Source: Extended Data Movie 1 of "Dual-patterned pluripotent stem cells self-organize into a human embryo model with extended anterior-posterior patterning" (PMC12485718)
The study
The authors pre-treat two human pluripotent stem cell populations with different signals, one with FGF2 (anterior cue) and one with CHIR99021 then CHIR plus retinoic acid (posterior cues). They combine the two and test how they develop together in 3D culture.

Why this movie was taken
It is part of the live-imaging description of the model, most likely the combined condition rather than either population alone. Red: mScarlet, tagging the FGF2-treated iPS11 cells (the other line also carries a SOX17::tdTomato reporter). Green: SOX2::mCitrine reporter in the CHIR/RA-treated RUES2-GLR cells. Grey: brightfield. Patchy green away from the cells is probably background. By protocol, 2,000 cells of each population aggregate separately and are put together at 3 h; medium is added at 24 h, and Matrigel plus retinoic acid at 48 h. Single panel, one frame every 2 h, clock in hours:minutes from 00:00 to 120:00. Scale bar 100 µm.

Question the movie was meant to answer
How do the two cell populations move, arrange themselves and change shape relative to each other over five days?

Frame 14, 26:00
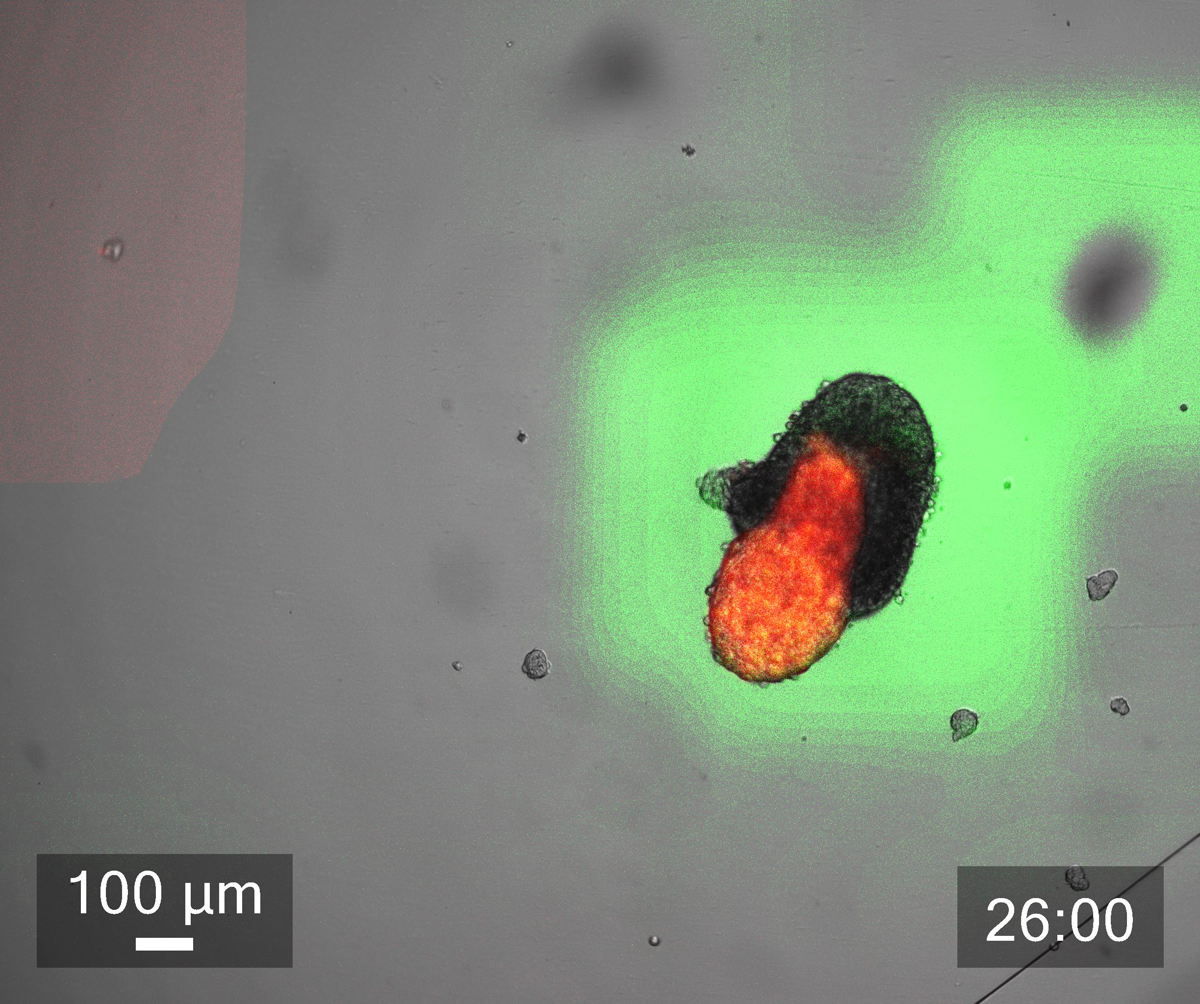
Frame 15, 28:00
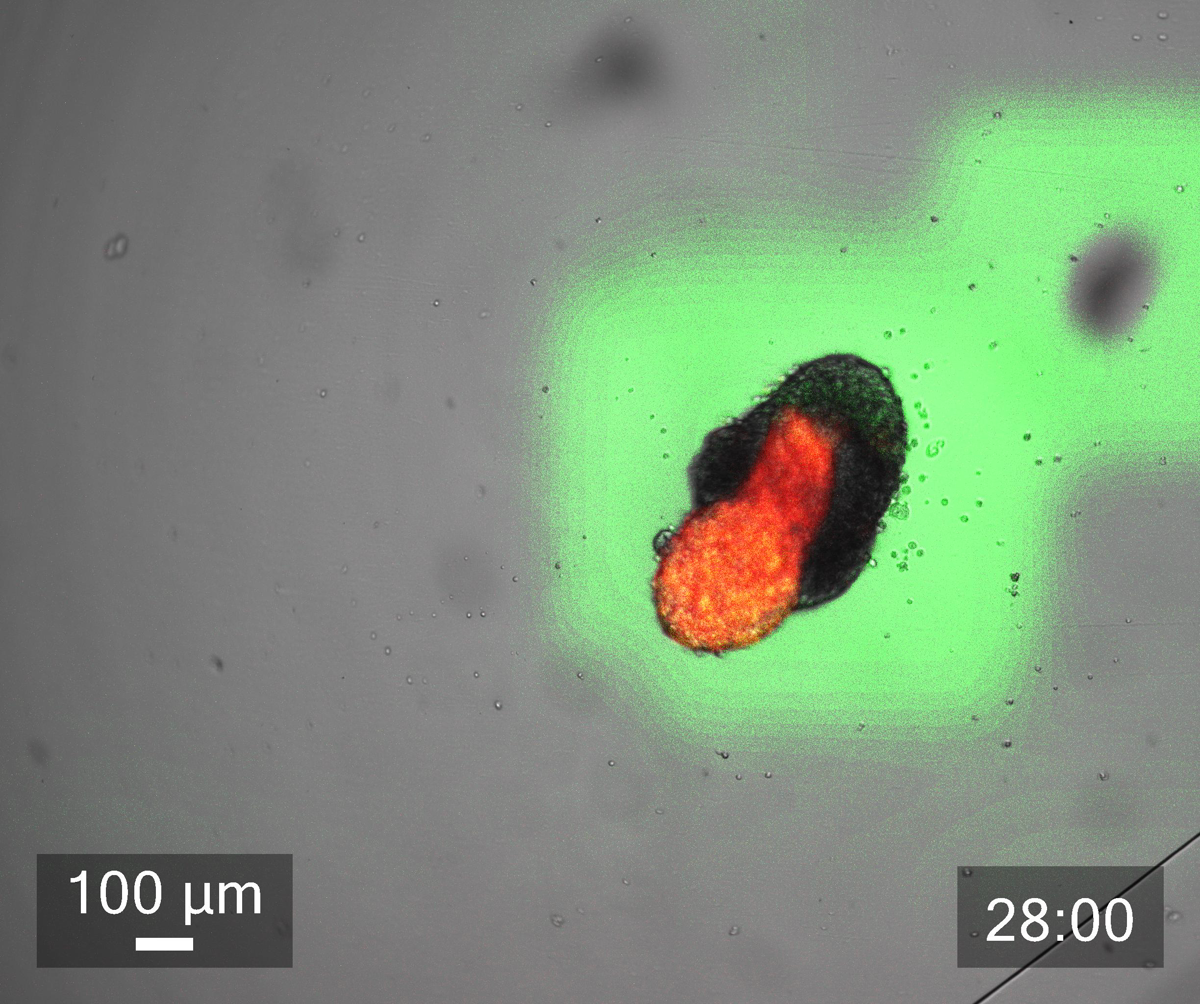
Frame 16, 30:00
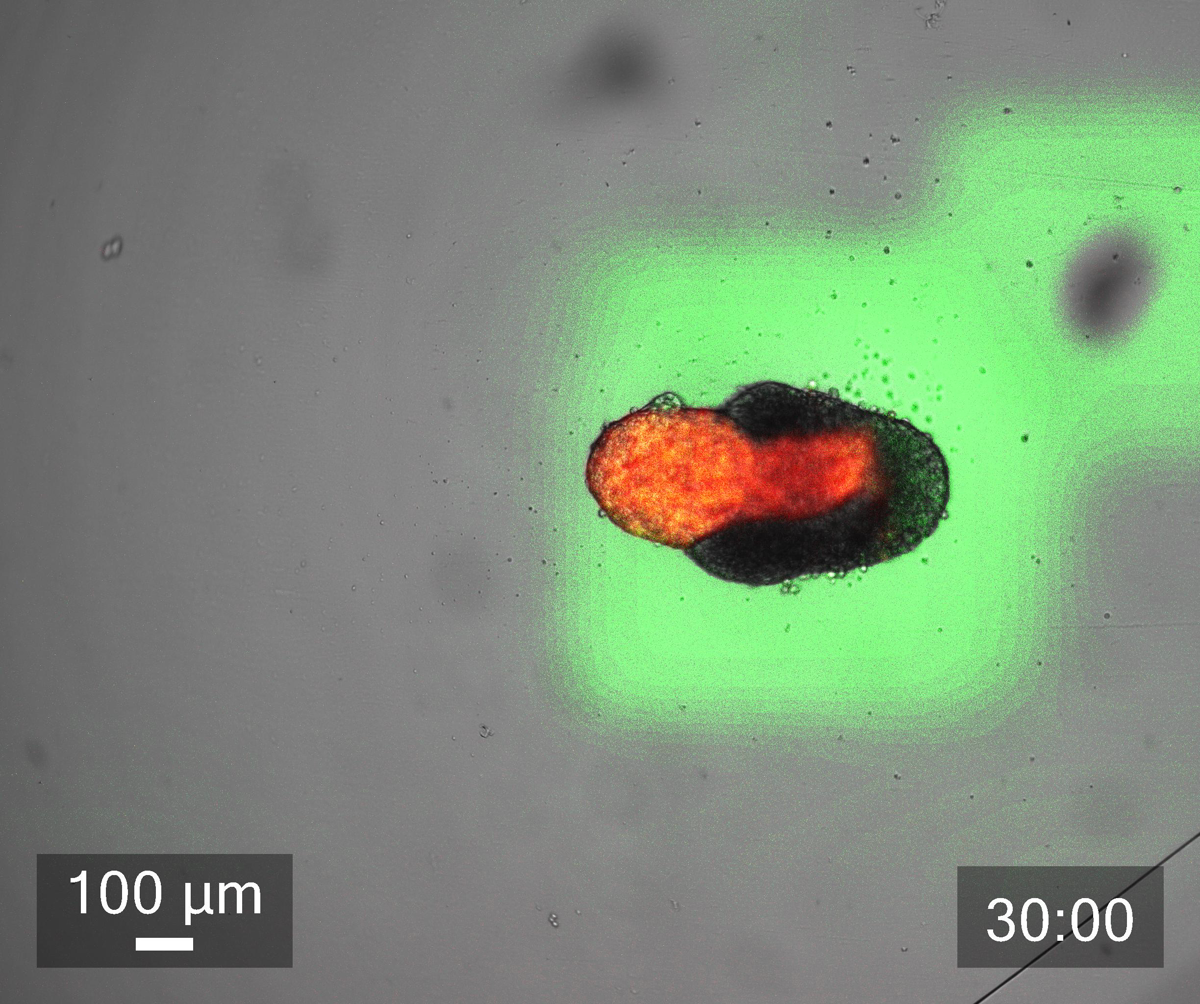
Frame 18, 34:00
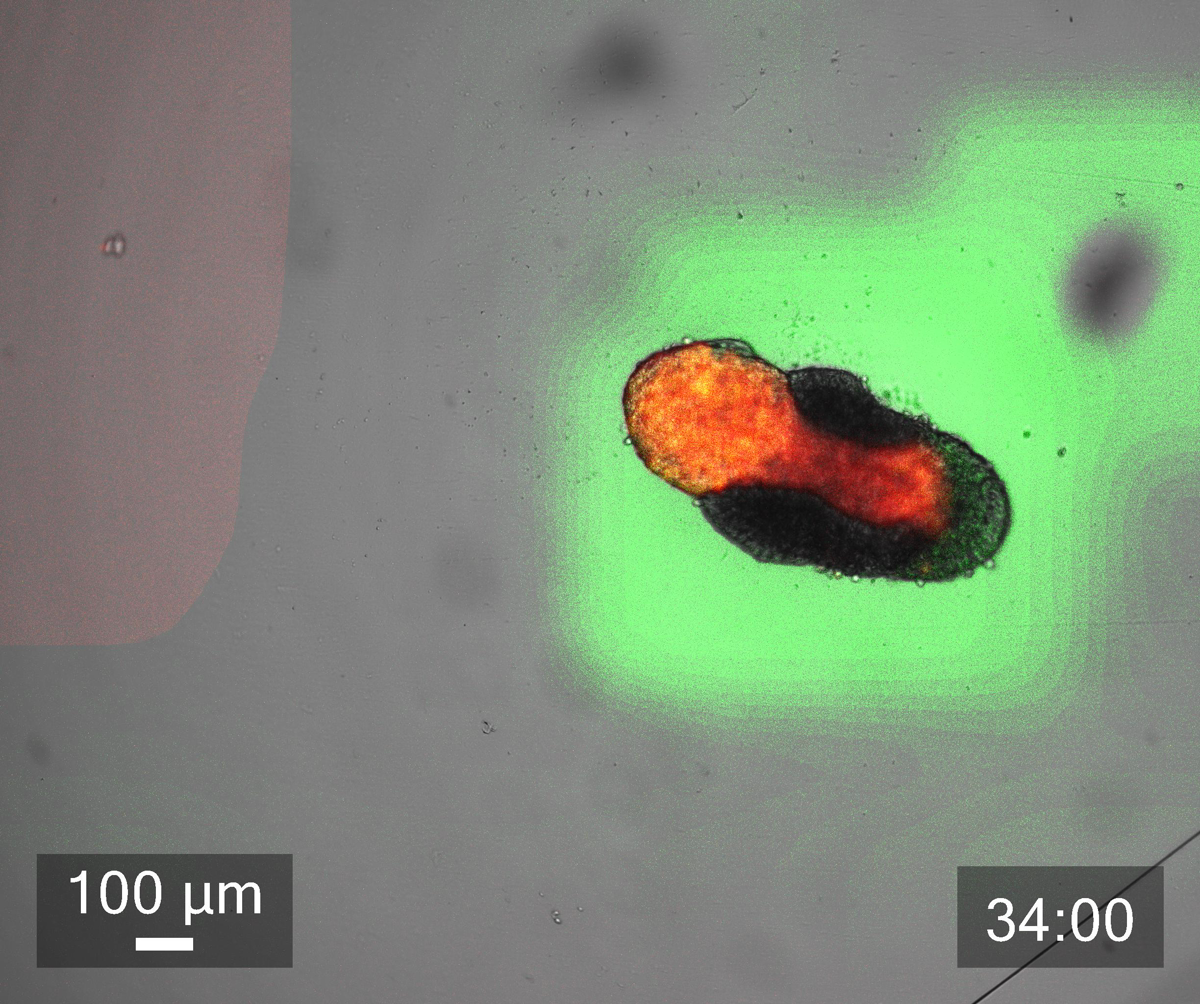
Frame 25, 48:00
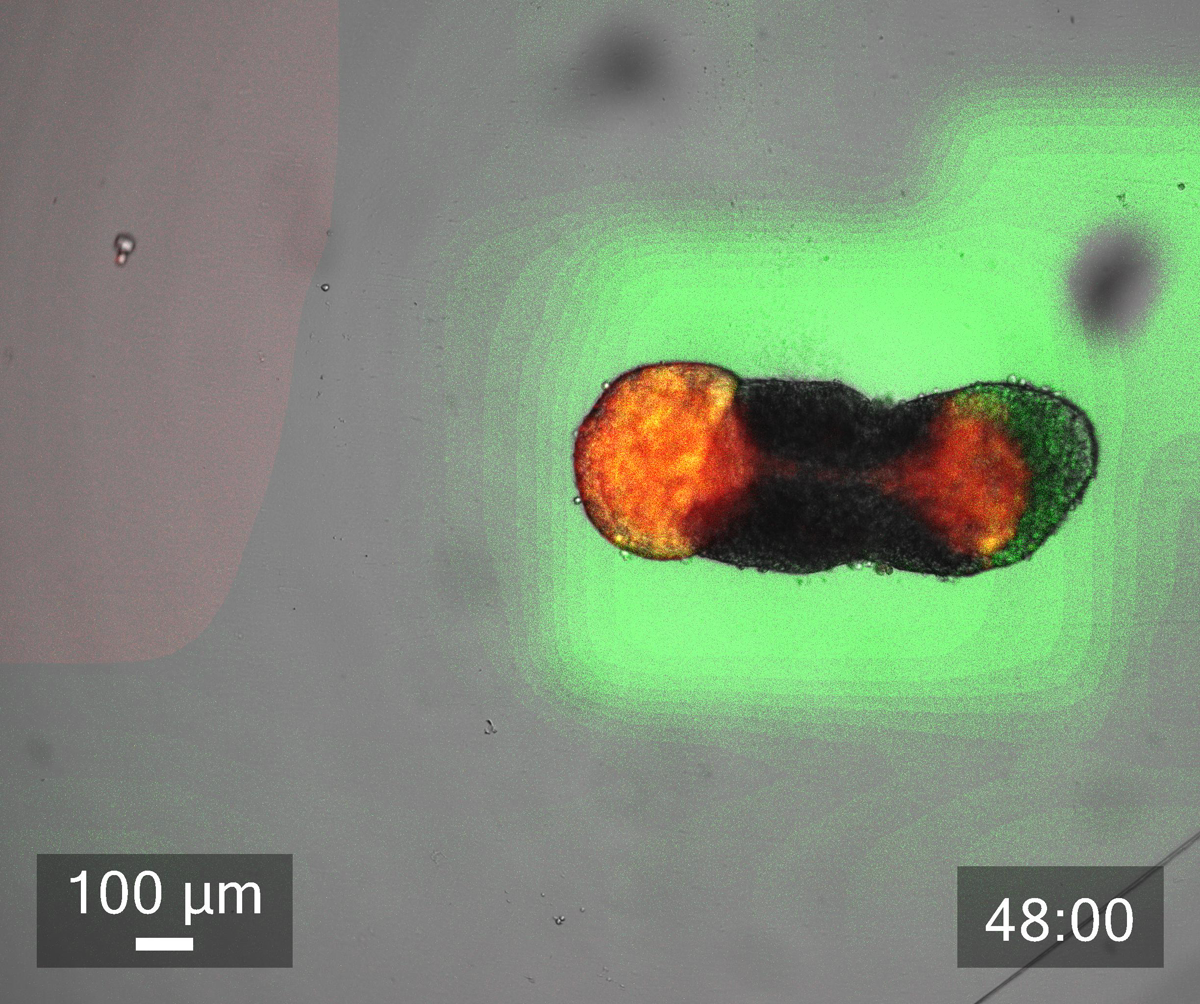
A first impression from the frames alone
The anterior-cue tissue is pinched at mid-length into two lobes joined by an axial strand. Seen: the mScarlet neck thins from about 125-150 µm at 26:00-30:00 to a strand of about 30-40 µm by 46:00-50:00. Lobes grow on both sides, and the strand is still continuous at 60:00. The order becomes FGF2 head, RUES2 collar, FGF2 inner lobe, RUES2 tip, so 'anterior' tissue ends up next to both regions. Established: differential adhesion or tension usually gives side-by-side, partial or full engulfment, and a mid-girdle pinch is less expected. Inference: an active contractile girdle, collar extension drawing out a soft core, or covering tissue that only hides a wider core.

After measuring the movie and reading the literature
Pinched anterior tissue is the forming neural tube
In the one lab-grown human embryo model filmed, the red anterior-cue tissue really narrows to a thin strand between two swellings, and the source paper already shows this as a neural tube forming between blocks of future somite tissue.

Two limits first. Only one combined gastruloid was filmed, so the movie's count is 1 of 1. And nothing here measures force, so the cause of the narrowing is untested.

What is seen is real. The buried part of the anterior-cue (red) tissue starts as a broad peg and then waists. By one method its half-maximum width falls from 116-125 µm at 26-30 h to 91 at 34 h, 51 at 38 h and 16-21 at 44-48 h; averaging across the gap gives about 30 µm at 44-48 h. Meanwhile the body grows from 579 to 900 µm and both red parts enlarge between 40 and 48 h. The FGF2-only aggregate stays round in 6 of 6 frames scored. The posterior-only movie has no red cells to score.

Some results go against the description. The strand is very faint at 44-48 h and breaks under thresholding at several times up to 54 h. Background steps at 50-60 h make it look stronger. The inner lobe's measured area dips at 52 h, and the FGF2-only aggregate also grows. The movie suggests continuity without proving it.

The paper fills that gap. A cleared confocal plane at 48 h shows an unbroken mScarlet neck, about 39 µm by its scale bar (1 gastruloid). The movie therefore understates the late width, but the core is truly narrow. The flanks are MEOX1-positive presomitic mesoderm around a SOX2-positive tube, and the tail-side part contains a lumen. At 120 h, 12 of 12 controls have a head, a narrower closed tube and a wide tail.

So the 'pinch' is most likely the neural tube forming, and the authors say so: extension and narrowing from 30 to 48 h into a thin tube joining brain-like head and tailbud. What appears to be this same gastruloid is printed in Extended Data Fig. 2a. Comparing it with two unlike drops engulfing each other ignores that these tissues are differentiating (inference).

For the cause, the paper proposes convergent extension plus mesodermal squeezing. With a ROCK inhibitor from 24 h, 10 of 10 gastruloids still have a narrower trunk, though 8 of 10 tubes fail to close properly and length falls 12%. That weakens a purely ROCK-dependent girdle, but 30-48 h was not imaged under the drug. Passive stretching cannot be separated from intrinsic narrowing.

Verdict: confirmed, and already in the source paper in pictures, words and proposed mechanism. Only a width curve from one movie is added.

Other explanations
Percentages 2 and 3 are for main driver only, and are untested.
1. The opaque collar merely hides a wide core (about 5% as main cause). For: the strand is dim under dark tissue and the movie width falls below the confocal one. Against: cleared single planes show a narrow neck.
2. A ROCK-dependent contractile girdle (about 10%). For: mesoderm surrounds the tube in cross-section; with Y-27632 8 of 10 neural tubes fail to close properly, so ROCK does matter for the tube. Against: with the drug from 24 h, 10 of 10 gastruloids at 120 h still have a narrower neural trunk between head and tail, and length falls 12%. Nobody imaged 30-48 h under the drug, so early effects are not excluded.
3. The extending collar passively draws out a soft core (about 20%). For: body length and lobe spacing rise as the neck thins. Against: cannot be separated from intrinsic narrowing in this movie.
4. A quirk of how the aggregates touched (under 5%). Against: 95% of AP gastruloids (n=87) break symmetry by 48 h and over 90% have the head, tube and somite plan at 120 h; head and inner red domain appear in 3 of 3 Matrigel conditions at 48 h (1 example each). No count of the 48 h pinch itself is given.

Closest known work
Nearest is the source, PMC12485718 (opened): same event, same hours, same reading as neural tube narrowing. Left as new: only a neck-width curve from one movie.
PMC11469962 (passages read): human RA-gastruloids with a neural tube flanked by somites; no second, anterior-cue population.
PMC9868421 (opened in part): in Xenopus, somitic mesoderm morphogenesis is needed for neural tube closure; similar tissue coupling, different organism and geometry.
PMC7108867 (abstract only): fibronectin joins zebrafish neural tube and paraxial mesoderm; related mechanics only.

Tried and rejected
- Saturation or display as the source of the lobes: rejected, since the neck shrinks by FWHM and by two thresholds in order and the FGF2-only movie gives none by the solidity measure (0 of 6 frames).
- Hidden wide core: rejected as the main cause by cleared sections, though the movie does understate late width.
- First neck values at 22-30 h in a check lay at the edge of the search window; replaced by a check.
- Lengths after 48 h and straight-axis values on the bent body: not used.
- Unbroken strand at 46-54 h from the movie: not demonstrated.
- Six literature searches returned nothing closer than the source.

